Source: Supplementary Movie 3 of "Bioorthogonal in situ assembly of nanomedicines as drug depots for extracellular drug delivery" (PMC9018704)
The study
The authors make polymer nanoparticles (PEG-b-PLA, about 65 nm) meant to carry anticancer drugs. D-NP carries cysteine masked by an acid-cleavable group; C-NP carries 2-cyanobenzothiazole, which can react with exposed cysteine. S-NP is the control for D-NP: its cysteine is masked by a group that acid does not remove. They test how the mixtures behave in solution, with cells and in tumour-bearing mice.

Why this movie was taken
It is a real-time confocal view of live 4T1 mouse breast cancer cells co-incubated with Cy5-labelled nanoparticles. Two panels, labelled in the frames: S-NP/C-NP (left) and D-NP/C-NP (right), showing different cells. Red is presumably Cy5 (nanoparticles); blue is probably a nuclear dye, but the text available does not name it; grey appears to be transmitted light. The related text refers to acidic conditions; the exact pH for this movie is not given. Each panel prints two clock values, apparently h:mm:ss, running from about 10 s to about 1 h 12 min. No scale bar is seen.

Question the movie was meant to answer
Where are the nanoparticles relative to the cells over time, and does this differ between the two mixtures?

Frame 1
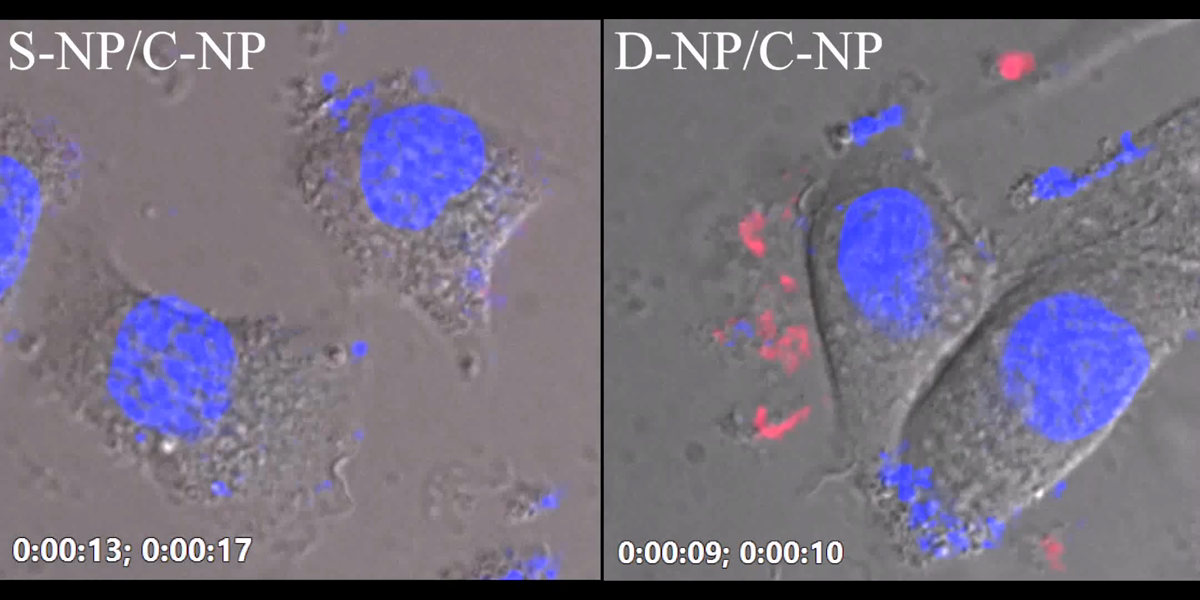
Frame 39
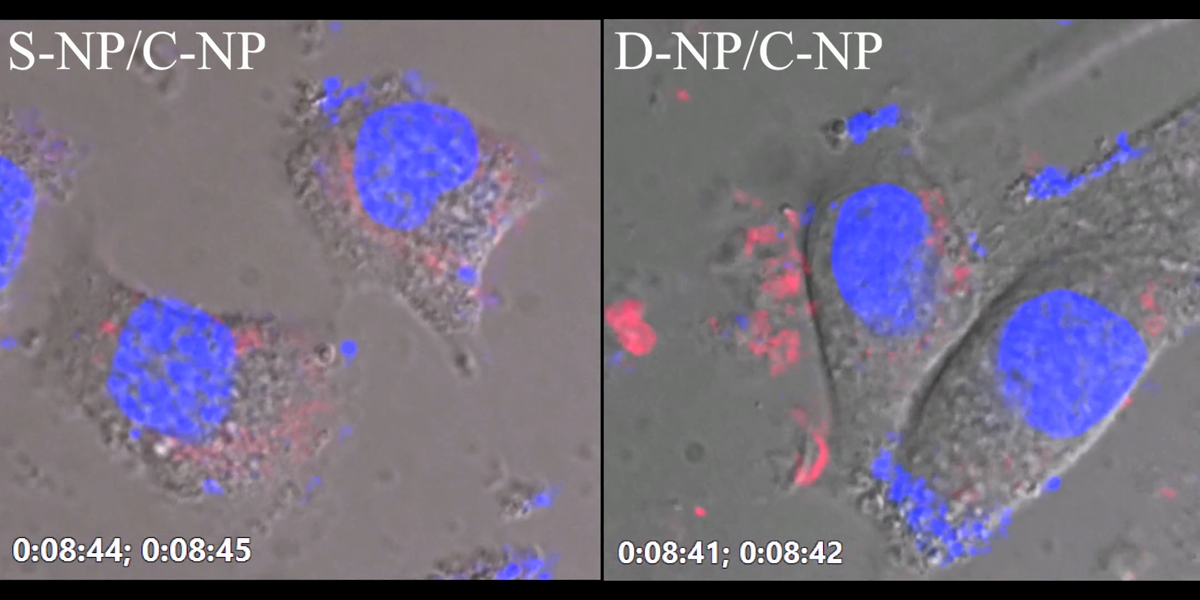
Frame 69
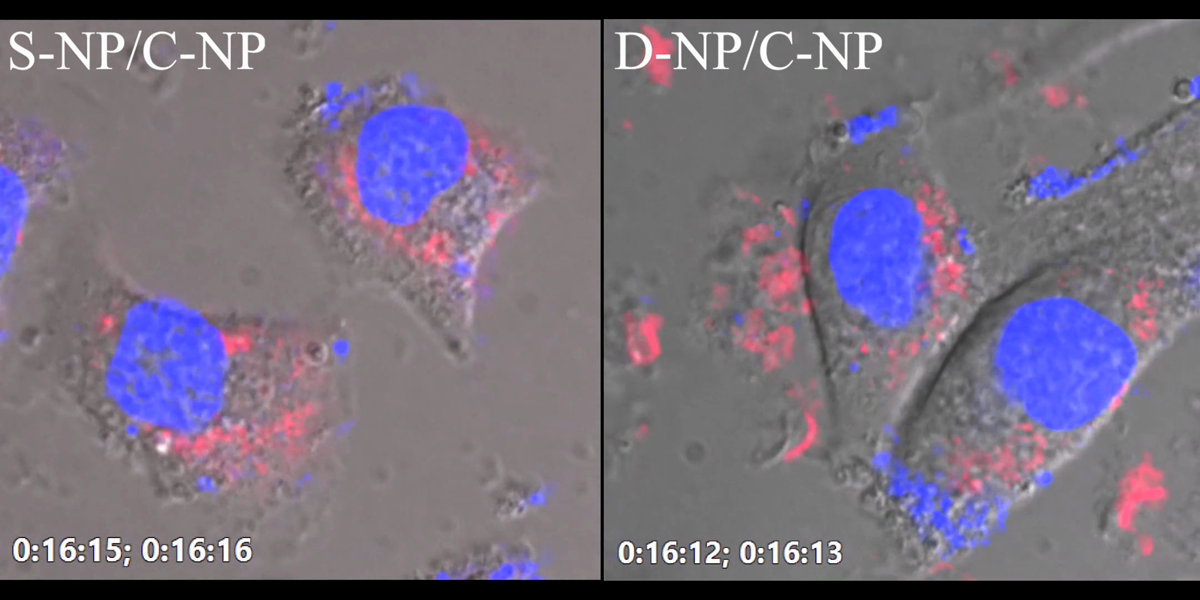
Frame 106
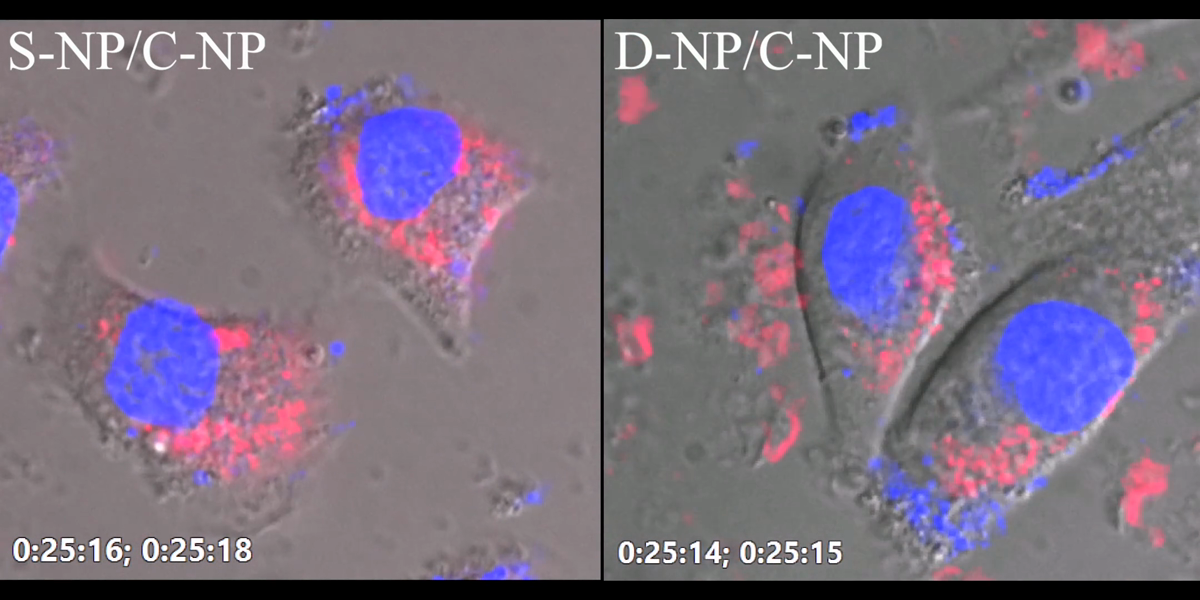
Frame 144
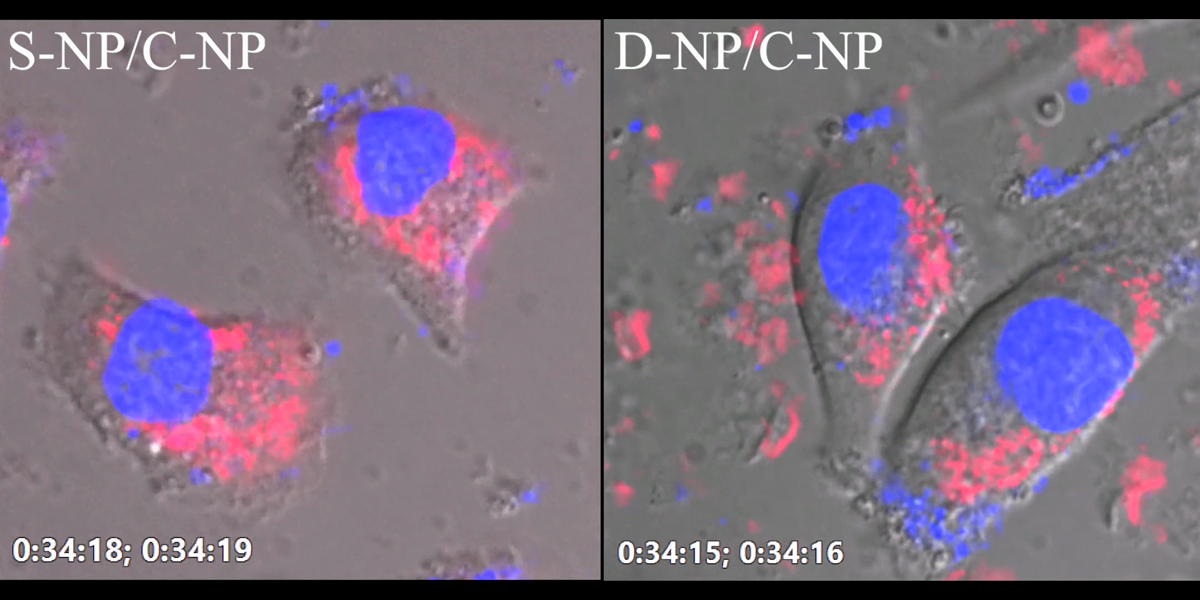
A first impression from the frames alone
The control medium carries a uniform tint matching a dispersed Cy5 haze, which the D-NP/C-NP medium lacks. Frames: cell-free background in S-NP/C-NP is pinkish from the first frame to the last, while D-NP/C-NP background is near neutral. Inference: if the tint is Cy5, it reports a pool of sub-resolution dispersed particles in the control and its depletion into clusters in D-NP/C-NP. That would also explain why D-NP/C-NP cells stop gaining signal while control cells continue. It would modify the note that control particles were too dilute to detect. Display scaling, gain or transmitted-light balance could produce the same tint.

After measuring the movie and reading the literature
Control medium glows red; depletion is unproven
The control medium has a faint red tint that is weaker over parts of two cells, so some of it is probably particle fluorescence, but with one unmatched dish of each kind the movie cannot show that the other mixture's free particles were used up.

The test that would decide this finding cannot be run: there are no raw Cy5 values, blank medium, detector settings or replicate dishes. There is one control field and one D-NP/C-NP field.

What is seen. When fluorescent nanoparticles are imaged without washing, unresolved ones should make the liquid glow and cells that have not yet taken them up should look dimmer. The control medium carries about 10 counts of excess red in 4 of 4 areas from the start; D-NP/C-NP medium carries 1-2 in 3 of 4, the fourth reading 6.6 before falling. The excess is added equally at every brightness (R = 1.00*G + 10.4), unlike a warm transmitted image. A search without chosen regions found compact low-red patches only on cells: a large one on the lower cell and a smaller one on the upper, with small patches around nuclei where blue may interfere. Blue overlay does not explain the main patch. The low-red area shrinks as uptake begins.

The exclusion is nevertheless regional: 50%, 22% and 14% of usable pixels in the lower, upper and edge cells, and not in the thin lamella. Compression makes the size uncertain. Extracellular Cy5 is likely as part of the tint, not proven as all of it.

What is untested. That the D-NP/C-NP haze was drained into clusters is an inference. Both mixtures were stirred for 2 h at pH 6.5 before addition, and clusters are there in frame 1, so depletion is not watched. The paper's own solution images after 2 h show clusters within a still diffuse background; haze is largely gone only by 4-8 h. A nearly haze-free dish is therefore more than those images predict, and a higher display floor could hide the remainder.

Uptake also speaks against a simple account. From 4 to 25 min, D-NP/C-NP cells gain 2.12 and 1.47 counts per minute, control cells 1.91 and 2.19. Later the D cells lose signal, which missing supply alone does not explain, and the control curve is limited by saturation. Flow cytometry after 2 h pre-incubation shows a reduced but still large uptake.

The paper prints the tint in Supplementary Fig. 18 without comment. Following the dispersed pool beside uptake is established, and agglomeration can raise uptake in another system. What remains new is a small measured tint in one dish. The observation holds; its depletion reading is weak.

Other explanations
1. Brightness-proportional transmitted-light or overlay colour alone: against, slope 1.00, flat brightness bins and cell-shaped low-red patches. For, exclusion is clear only in parts of two cells. About 0.08.
2. Different Cy5 offset, gain or display floor between dishes: cannot make the patches, but can supply the residual 4-5 counts in the control and hide D haze. For: similar early uptake, and diffuse background at 2 h in Figs 2i and 5b. Against: small clusters could feed D cells. Settings unreported. About 0.55 that it contributes materially to the S-D difference.
3. Blue overlay creating the low-red patches: against, the lower cell's R-G is 7.6-6.9 in B-G bins from 3 to 15 while D cells at equal blue show no drop; nuclei and their fringes are affected and are not used. About 0.05 for the main patch.
4. Codec colour quantisation: two-level values and many repeated frames make it likely to distort size; unlikely to invent a 10,000 px patch matching one cell that shrinks as uptake starts (share below 7: 0.53 at frame 1, 0.24 at frame 19, 0.11 at frame 25). About 0.07.
5. Medium fluorescence or free Cy5: the same medium recipe should tint D at matched settings; free dye in the control is possible. About 0.1.
6. Out-of-focus light from bright cells: explains the late halo (19.2 near cells, about 14 far), not frames 1-6.
7. Sedimentation or focal height differing by field: untested, one field each; about 0.2 contribution.

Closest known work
Nearest: PMC9018704 (opened, the source). Figs 2i and 5b already show dispersed haze and its partial conversion to clusters in solution. Left as new: only the measured additive tint in the cell dish and its partial exclusion by 2 cells.
PMC4627765 (passages opened): plate-reader tracking of dispersed silica particles in supernatant beside uptake; different particles, no acid cross-linking.
PMC5485545 (passages opened): agglomerated silica was taken up more than dispersed silica, so clustering need not lower uptake.
PMC7579405, PMC6469241 (not opened; openings only): other acid-triggered nanoparticle aggregation.

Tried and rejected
Colour balance proportional to brightness: rejected. Blue overlay as cause of the main low-red patch: rejected. Early tint as glow from cells: rejected, profile flat at 10.5-10.8 with distance. Haze falling during the movie: not seen in control apart from a dip of about 1 count; D already low in 3 of 4 areas at frame 1. My first statement that cells stand out as a whole was too wide: only regions of 2 cells do; the partial edge cell and the thin lamella do not. 'Control cells continue while D cells stop': slopes at 25-45 min are 1.14 and 1.10 (S) against 0.11 and 0.41 (D), and afterwards 0.32 and 0.19 against -0.43 and -0.62, but 22-25% of control cytoplasm pixels are saturated at the end. Control background step at frame 169, possibly codec or display. Intravital movies viewed as repeats: no comparable medium.

